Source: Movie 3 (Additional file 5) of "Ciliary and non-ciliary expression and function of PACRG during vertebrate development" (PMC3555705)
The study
PACRG encodes a conserved protein known from flagella. The authors map its expression in frog, mouse, rabbit and zebrafish embryos, and knock it down in the frog Xenopus laevis with a translation-blocking antisense morpholino (MO) to test its role in development.

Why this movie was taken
To follow high-dose morphants during gastrulation. Two whole embryos are shown side by side in vegetal view, dorsal side up, from stage 9 to 12.5. Left: control, labelled co-MO (control morpholino; the paper's text also calls it uninjected). Right: PACRG-MO, 2 pmol according to the matching figure, injected into the prospective dorsal marginal zone at the four-cell stage; the ventral side was not targeted. Greyscale images from an inverted microscope, with no fluorescent marker described. Recorded at one frame per 2 min; printed clock 0 to 358 min. Playback pauses at stages 10 and 11. Added marks: blue arrowhead, dorsal lip; green arrowhead, ventral lip; red asterisk, dorsal site of interest in the morphant. No scale given.

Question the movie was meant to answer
Does PACRG knockdown on the dorsal side affect blastopore lip formation and closure, and if so, where and when?

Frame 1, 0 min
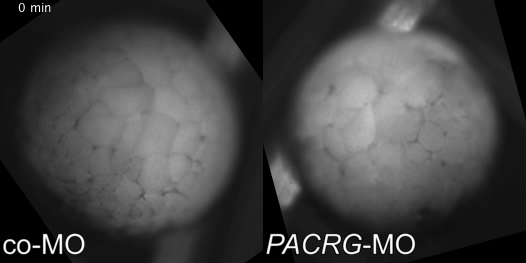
Both embryos are late blastulae that have not yet begun gastrulation. Large, yolk-filled vegetal cells, the future endoderm, still tile the surface facing us, and the continuous pigmented groove of a blastopore lip is not evident in either. The dark spots where cells meet are probably pigment or small clefts at junctions, since they are scattered rather than gathered into a dorsal arc. In the control, smaller cells lie toward the ventral side. Such differences in cell size and arrangement can reflect cleavage pattern and viewing angle, so they are not yet a phenotype.

In normal *Xenopus*, dorsal marginal cells next constrict their apices into bottle cells, concentrating pigment and indenting the surface as the dorsal lip. Lip formation then spreads laterally and ventrally into a ring. Mesoderm rolls inward over it, while convergence of the marginal zone and epiboly of the animal cap squeeze the ring shut over the yolk.

The morpholino blocks PACRG translation where the dorsal lip should arise, leaving the untargeted ventral side as an internal reference. PACRG is known from flagellar microtubules. Whether these cells need it for constriction, involution or convergence is open, and surface views alone may not separate those steps. No dorsal defect is obvious yet, but the morpholino has been present since the four-cell stage, so hidden changes in dorsal cells could already exist.

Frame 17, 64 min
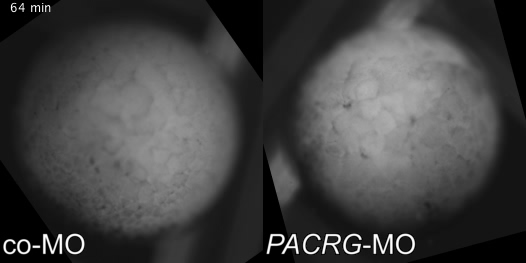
Both embryos are still subdividing their yolky surface cells, and neither has a recognisable dorsal lip. In the morphant, the large pale vegetal cells break up into a cluster of clearly smaller ones, with new boundaries appearing over the hour. In the control, the cells on the ventral side turn into a finer mosaic, while larger ones persist nearer the vegetal centre. This fits unequal, increasingly asynchronous cleavage: in *Xenopus*, yolk-rich vegetal cells are larger and divide more slowly than marginal cells.

The dark spots appear, shift and fade at cell corners as boundaries rearrange, so they probably mark pigment or clefts drawn in at junctions. None has joined into a dorsal arc as constricting bottle cells would.

Cytokinesis therefore continues in the morphant. The dividing cells we can follow include some in its dorsal half, between the margin and the vegetal pole. How much morpholino they inherited is unknown, since each four-cell blastomere spans animal to vegetal pole. With the control also lacking a lip, its absence in the morphant is not yet a delay.

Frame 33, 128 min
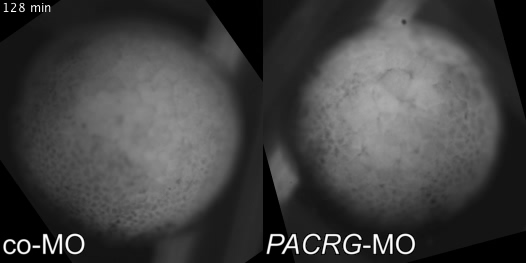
Both embryos are refining their surface into smaller cells, and neither has formed a definite dorsal lip. In the control, a mosaic of small, dark-faced cells with paler borders sharpens ventrally and spreads along one flank. In the morphant, similar cells emerge along both flanks and more faintly on the ventral side. Cleavage probably accounts for much of this, while early epiboly may be carrying marginal cells into vegetal view. In this mosaic the dark units look like whole pigmented cell apices rather than marks at the junctions.

On the morphant's dorsal half, boundaries darken around a large pale cell or patch, whose exposed face narrows from about 108 to 128 min. That could be division, apical contraction or neighbours closing over it. The short curved boundary outlines this patch rather than a row of constricted bottle cells, so I would not call it a lip. Coarser cells persist there, but normal yolk-rich cells are also large, so slowed division by the morpholino is unproven.

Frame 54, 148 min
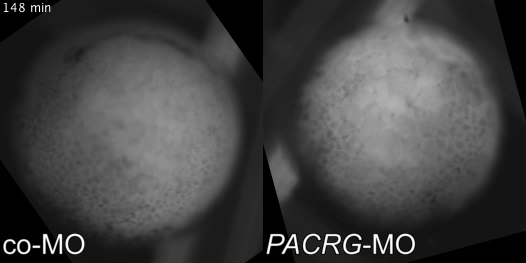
The control embryo has begun gastrulating: between 128 and 144 min a dark arc appears along its dorsal margin, and by 148 min it is sharper, with a dense pigmented patch at one dorsolateral end. The arrowhead at the 144 min pause, presumably stage 10, identifies this as the dorsal lip. In *Xenopus*, such a groove forms as bottle cells contract apical actomyosin, shrinking their pigmented faces and bending the surface inward. Individual bottle cells are not resolved here, and involution cannot yet be seen.

The morphant shows no matching arc at its asterisked dorsal site. The curved boundary around its pale patch fades instead of deepening, supporting the earlier view that it was not a lip, while the small-celled flanks persist. This is the first dorsal difference in the expected direction. PACRG loss may delay or block bottle-cell constriction, or act earlier on dorsal cells. One embryo cannot separate these, and slight tilt could hide a lip beyond the rim.

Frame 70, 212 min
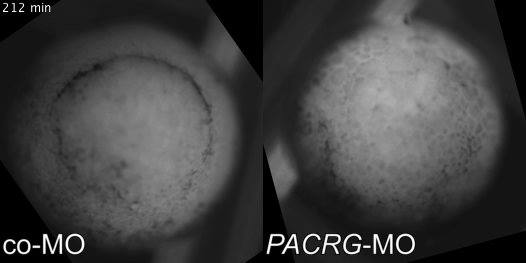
The control's lip is now spreading from dorsal to ventral, as successive marginal cells probably constrict into bottle cells. Its pigmented arc extends down both flanks from 160 to 192 min, and by 212 min only the ventral part is still broken into specks. The dorsal lip also advances over the yolk by roughly a tenth of the embryo's diameter, and the smooth tissue outside it widens. This fits epiboly and convergence, with involution probably carrying mesoderm inside. Its midline pigment thins after 200 min, perhaps as bottle cells are drawn under the lip.

The morphant still has no dorsal lip. Large yolky cells remain at its dorsal midline and broad, pale-bordered cells become clear beside them. On one dorsolateral side isolated dark clefts deepen, but they do not join into an arc. Meanwhile pigment gathers into streaks on the ventrolateral flanks, on one from about 192-196 min and on the other from about 204 min, probably early lip formation. The embryo can therefore concentrate pigment away from the injected region, which argues against a general arrest. The defect looks regional, though altered dorsal fate, slowed division, weakened adhesion or high-dose toxicity could produce it as well as failed constriction.

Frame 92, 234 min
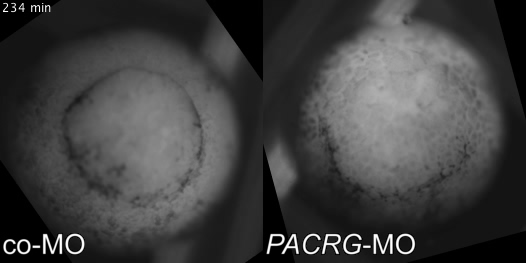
The control has nearly completed its blastopore ring and is closing it. Its scattered ventral specks join into a broken ventral lip by 228-234 min, while the ring narrows by about a tenth across. The dorsal lip advances over the yolk by roughly 6% of the embryo's diameter, now as a thin, clean edge. Involution and convergent extension probably drive this, as bottle-cell pigment moves out of sight dorsally.

The morphant's two flank streaks link into one ventral arc by 228-234 min, and the arrowhead at the 232 min pause, presumably stage 11, marks it as ventral lip. Its asterisked dorsal side still has no pigmented lip, only broad, pale-bordered cells. The ventral lip therefore forms near the control's time without a visible dorsal one, suggesting that marginal cells follow local timing rather than a relay from the dorsal lip. This strengthens the case for a regional defect over whole-embryo delay, but does not identify the dorsal step that fails.

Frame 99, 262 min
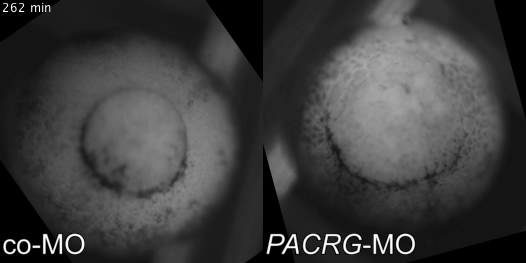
The control is now closing its blastopore quickly: the ring narrows by about a quarter in 28 min, covering roughly 40% of the yolk exposed at 234 min. It also rounds up, and its broken ventral specks merge into a nearly continuous lip. Closure is lopsided, with the dorsal lip advancing about four times as far as the ventral one. This fits normal *Xenopus*, where convergent extension makes the dorsal and dorsolateral sides close faster from mid-gastrula on (PMC5896886), while involuting mesoderm and tightening marginal tissue pull the ring shut. The widening smooth surface outside probably reflects epiboly, since involution itself is hidden.

The morphant's ventral arc also becomes more continuous. Its middle moves inward by about 5% of the embryo's diameter, roughly twice as far as the control's ventral lip, although the yolk ahead shifts the same way by about half as much. Ventral tissue is therefore moving, not merely pigmented. Its ends reach the flanks and stop. The dorsal midline stays in place and the pale-bordered dorsolateral cells creep only slightly toward the yolk, with no advancing edge. The yolk therefore stays largely exposed. The deficit is chiefly dorsal movement, whether from lost convergence and involution or an earlier cellular failure.

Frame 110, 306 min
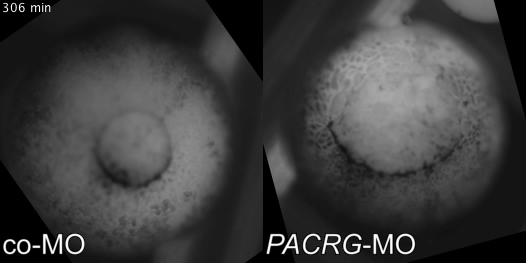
The control is still closing its blastopore, though more slowly: the ring narrows by nearly 30% in 44 min, halving the exposed yolk. The dorsal lip again advances more than twice as far as the ventral one. The ventral lip closes in on a pigmented patch that barely moves on the yolk, so the marginal tissue is advancing over the endoderm, as expected if convergence and involution continue beneath the smooth surface.

The morphant's ventral lip condenses from ragged specks into a darker line, and its middle moves dorsally at least as far as the control's ventral lip. Here the yolk just ahead shifts the same way, so the lip probably displaces yolk as well as covering it. Its ends hardly move, so the arc flattens instead of becoming a ring. From about 278 min, one end sharpens into a pigmented node with elongated cells pointing toward it; probably the contracting lip is stretching neighbours that neither constrict nor converge. The dorsal side still forms no pigmented lip, although smaller cells now appear among its broad dorsolateral ones. After more than two hours a simple delay looks less likely, but a very late lip is not excluded.

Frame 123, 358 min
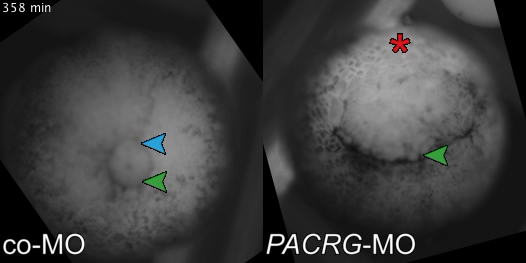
The control is bringing gastrulation near its end: its blastopore narrows by about 40%, leaving a small yolk plug. The dorsal lip makes nearly all the visible advance, but the yolk shifts ventrally with it. The pigmented patch on the yolk disappears at the ventral lip by about 334 min, while pigmented cells outside move toward that nearly stationary lip. This opposing movement suggests ventral involution, with bottle cells probably being internalised, although the interior is hidden.

The morphant's ventral lip keeps moving dorsally and flattening. Its other end also sharpens into a pigmented node from about 322 min, with elongated cells converging on it, probably through local constriction. From about 338 min pigment gathers in patches dorsal to this node, along that dorsolateral flank, so lip-like contraction may be spreading dorsally very late. No lip appears at the asterisked midline, and much of the yolk remains exposed.

Dorsal knockdown thus coincides with an absent dorsal lip and failed closure, despite ventral activity. Loss of dorsal identity alone fits poorly: ventralised *Xenopus* embryos form bottle cells all around, late and nearly together, and still close (PMC9064293). One embryo without rescue cannot establish specificity or separate failed constriction and convergence from slowed development or toxicity.

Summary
Gastrulation closes the embryo's surface over its yolk-rich endoderm. Marginal cells form a pigmented blastopore lip, probably by apical constriction into bottle cells; involution, convergence and epiboly then shrink the ring, although the internal movements are hidden here. Until about 128 min both embryos mainly subdivide their surface cells, and small pigmented cells become visible toward the margin. The control forms its dorsal lip by 144-148 min, spreads it down both flanks by 192 min and completes a broken ring by 228-234 min. The ring then closes, led by the dorsal lip, leaving a small yolk plug at 358 min. The morphant gathers pigment on its ventrolateral flanks from about 192-204 min and joins it into a ventral arc by 228-234 min. This arc moves dorsally and flattens, partly carrying yolk with it, and its two ends sharpen into pigmented nodes from about 278 and 322 min. From about 338 min pigment also gathers dorsolaterally beyond the second node. The morphant forms no visible lip at the dorsal midline, so its blastopore stays open.

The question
Yes for this pair of embryos: dorsal knockdown accompanies a missing dorsal lip and failed blastopore closure. The difference appears at 144-148 min, when only the control has a lip. At 212 and 262 min the morphant's dorsal side remains lipless while its ventral lip forms near the control's time and advances; at 358 min yolk is still broadly exposed beside the asterisk. The movie thus answers where and when clearly, but causation only partly. One embryo per condition, without rescue or a tracer, cannot exclude toxicity or off-target effects, or separate failed constriction from altered division, adhesion or fate. The late dorsolateral pigment on one flank leaves a severe dorsal delay possible.

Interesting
1. The morphant's ventral lip forms on time without a visible dorsal one, so ventral cells probably follow local timing rather than a relay. Other work agrees: ventralised embryos, which lack dorsal tissues, form bottle cells nearly together all around at about stage 10.5 and close symmetrically (PMC9064293). By that standard, merely losing dorsal identity should give a late dorsal lip, so the defect here seems to go further. Marginal-zone explants lacking bottle cells also still converge (PMC9064293), so missing bottle cells alone may not explain failed closure. Ventralising PACRG morphants would test whether their dorsal cells can constrict or converge at all.

2. Broad, pale-bordered cells are conspicuous on the morphant's dorsolateral surface at 212-262 min, but smaller cells appear among them later and some broad ones elongate. Division is therefore probably not blocked, though smaller cells could also have moved into view. Whether these cells carry morpholino is unknown. A co-injected tracer, membrane-GFP, mitotic counts and rescue with morpholino-resistant PACRG RNA would help.

3. The ventral arc's ends become nodes with elongated neighbours pointing toward them, while its middle flattens. The nodes may mark a mechanical boundary where a contracting lip pulls on tissue that does not constrict. Pigment gathering beyond one node after 338 min suggests that this boundary is not fixed. I am moderately confident of the pattern; tension is a guess. Laser cuts beside the nodes, myosin imaging and a longer recording could test it.

